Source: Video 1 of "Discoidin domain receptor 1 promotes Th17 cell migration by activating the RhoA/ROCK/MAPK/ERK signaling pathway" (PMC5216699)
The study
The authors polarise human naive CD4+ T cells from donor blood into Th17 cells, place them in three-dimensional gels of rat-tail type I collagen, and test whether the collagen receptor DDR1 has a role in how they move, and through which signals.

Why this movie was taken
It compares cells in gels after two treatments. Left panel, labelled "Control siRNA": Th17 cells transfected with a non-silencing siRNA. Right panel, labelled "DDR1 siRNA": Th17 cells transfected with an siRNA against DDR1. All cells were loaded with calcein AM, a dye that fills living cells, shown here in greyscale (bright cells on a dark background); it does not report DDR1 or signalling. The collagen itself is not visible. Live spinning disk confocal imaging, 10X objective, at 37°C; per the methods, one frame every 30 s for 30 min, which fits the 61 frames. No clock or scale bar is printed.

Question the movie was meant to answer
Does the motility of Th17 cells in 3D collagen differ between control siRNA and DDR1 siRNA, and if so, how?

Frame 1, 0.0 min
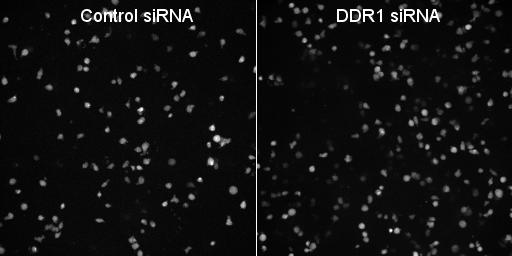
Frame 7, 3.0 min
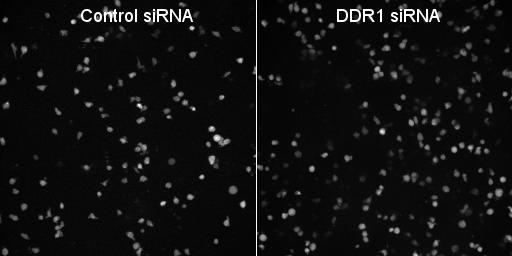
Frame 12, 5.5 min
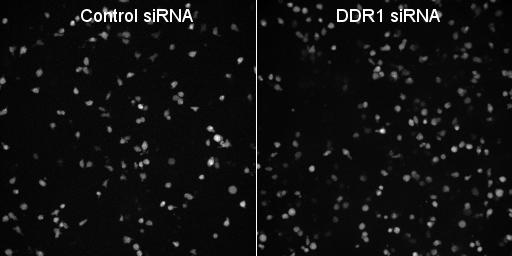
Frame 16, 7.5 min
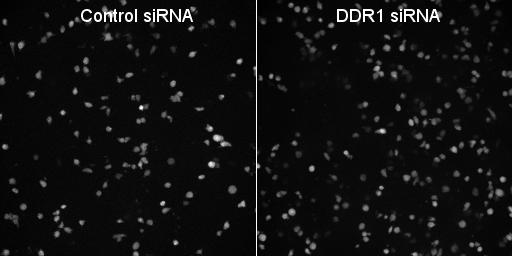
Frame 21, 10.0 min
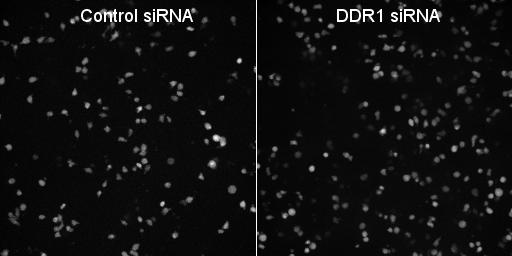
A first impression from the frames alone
Possible end of cell division: one bilobed body resolves into two similar round cells that stay side by side, then start to move. Seen: at 0-1.5 min a single oval body. From 2.5 to 7.5 min it looks like a dumbbell with a waist. By 8.5 min it is two small, round, similarly bright cells with a clear gap, which hold position until about 16 min and then spread or shift (17-18 min). Known: T cells round up for mitosis, and daughters usually take time to regain polarity and motility. Inference: this could be late cytokinesis of a Th17 cell in collagen, with a motility pause afterwards. It differs from the other partings in the notes because both bodies stay round, matched and still. Two touching neighbours that drift apart remain possible, since no metaphase stage is seen.

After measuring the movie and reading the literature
A T cell possibly finishing division in collagen
In the control gel one still, oval body resolves into two equal, round, nearly motionless cells, one of which leaves several minutes later; this single event looks like the end of an ordinary T cell division, but two touching neighbours drifting apart cannot be excluded without earlier frames or a DNA label.

What could not be tested comes first. The movie has no nuclear, midbody or tubulin label and begins with the body already elongated. There is no second movie. Division is therefore a reading of one event, not a result.

What is seen. Just below the saturated cell in the control gel sits a bright, elongated body that hardly moves. Over 7 minutes it lengthens (aspect ratio 1.3 to 1.7), gains a waist and resolves into two equal round cells; a clear gap is present by about 10.5 min. They then stay about 6 px apart until 16 min, when the right one elongates, dims and leaves, while the left only shifts. The first reader's description holds, with two corrections: the waist is measurable only from about 5.5 min, and only one cell truly departs.

For division. Total calcein is conserved. The two cells start at a calcein ratio of 0.96-0.99. The body is the only 1 of 92 early control tracks that is still, elongated and in the brightest quarter. Of 28 control splits, this is the only one conserved, matched, round and still. A figure-of-eight followed by two equal round cells is what a published T cell tracker uses to recognise mitosis.

Against it. Two matched cells placed 3.5 px apart reproduce the first 11 frames as well as one body does. The same screen gave one hit among 57 splits in the DDR1 siRNA panel, and that hit is false: two cells already separate at frame 1 that merge and part. It was briefer and less equal, but it shows that still neighbours can pass the screen. The target's products are only modestly small. Their match decays to 0.80 before departure and 0.56 after. I put division at about 60% and touching neighbours at about 35%.

The pause. The two cells rank among the slowest tenth or so of control tracks for frames 17-32 and move more afterwards. That is measured for one pair; calling it post-mitotic is inference. A short pause after cytokinesis is known in mesenchymal cells, and division inside collagen in cancer cells.

Relation to the paper. It plots velocity and tracks, and the passages and figures I opened do not mention division in these gels. One event says nothing about DDR1 and cannot alter a 75% fall in velocity. Imaging from earlier with a DNA dye would settle the case. I score it as probably ordinary: at most a new example of a known kind.

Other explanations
(1) Two similar still neighbours touching or overlapping in projection that move apart, about 35%. For: template fit up to frame 11; 15 control and 59 DDR1-siRNA neighbour pairs last >=10 frames; a demonstrated look-alike at (380,187) in the DDR1-siRNA panel, two cells at frame 1, one object at frame 10, two again by frame 13. Against: that pair was unequal (0.77) and merged only briefly, whereas the target shows no separate bodies for 7 min, then opens steadily to a gap with equal products. (2) One cell changing shape or leaving focus, <5%: two persistent round products with conserved total speak against. (3) Splice, drift or display artefact, <1%: a neighbouring round cell at (171,162) stays put and frame differences are smooth. (4) Apoptotic fragmentation, <3%: equal calcein-retaining halves, one later migrating.

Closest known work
Nearest: PMC11809811 (DeepKymoTracker; passages opened), which calls T cell mitosis uniform and detects it as a figure-eight followed by two round daughters of practically equal radius. Same: this shape sequence. Differs: the passages read do not treat collagen or motility after division. PMC10553821 (passages opened): mesenchymal cells separate rapidly at cytokinesis, often pause briefly, then migrate; same order, different cell type, tissue and time scale. PMC7887597 (passages opened): cancer cells dividing in collagen gels elongate and push the matrix; same setting, different cell. PMC3880260 (passages opened): B lymphocyte division and motility tracked in microwells. PMC2276041 (opened by keyword): T cell migration in 3D matrix, no hit for division. PMC13360736 (passages opened): same group's later Th17/DDR1 paper, only says the inhibitor 7rh does not alter proliferation. Left as new: at most one possible Th17 example in collagen with unequal release.

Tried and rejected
One cell or two at frame 1 by model fit: undecidable before frame 12. Half-size daughters: only modestly small. The joint chance with both steps <0.35 px/frame came out 0.0000, but one of the two cells is itself at 0.39 in that window, so it is not used. Screen for further divisions: 28 control and 57 DDR1-siRNA splits; the six other first-count control hits and DDR1-siRNA hits viewed in a check, the further ones in checks, were clusters, passing neighbours, unequal fragments or re-merging neighbours. The crop for (256,189) in a check was off-centre, at the panel border, so that weak hit (it failed the stricter recount) was not judged. With zero convincing cases in the DDR1-siRNA panel and one possible in control, no rate or comparison is made. No scale bar: distances stay in pixels.

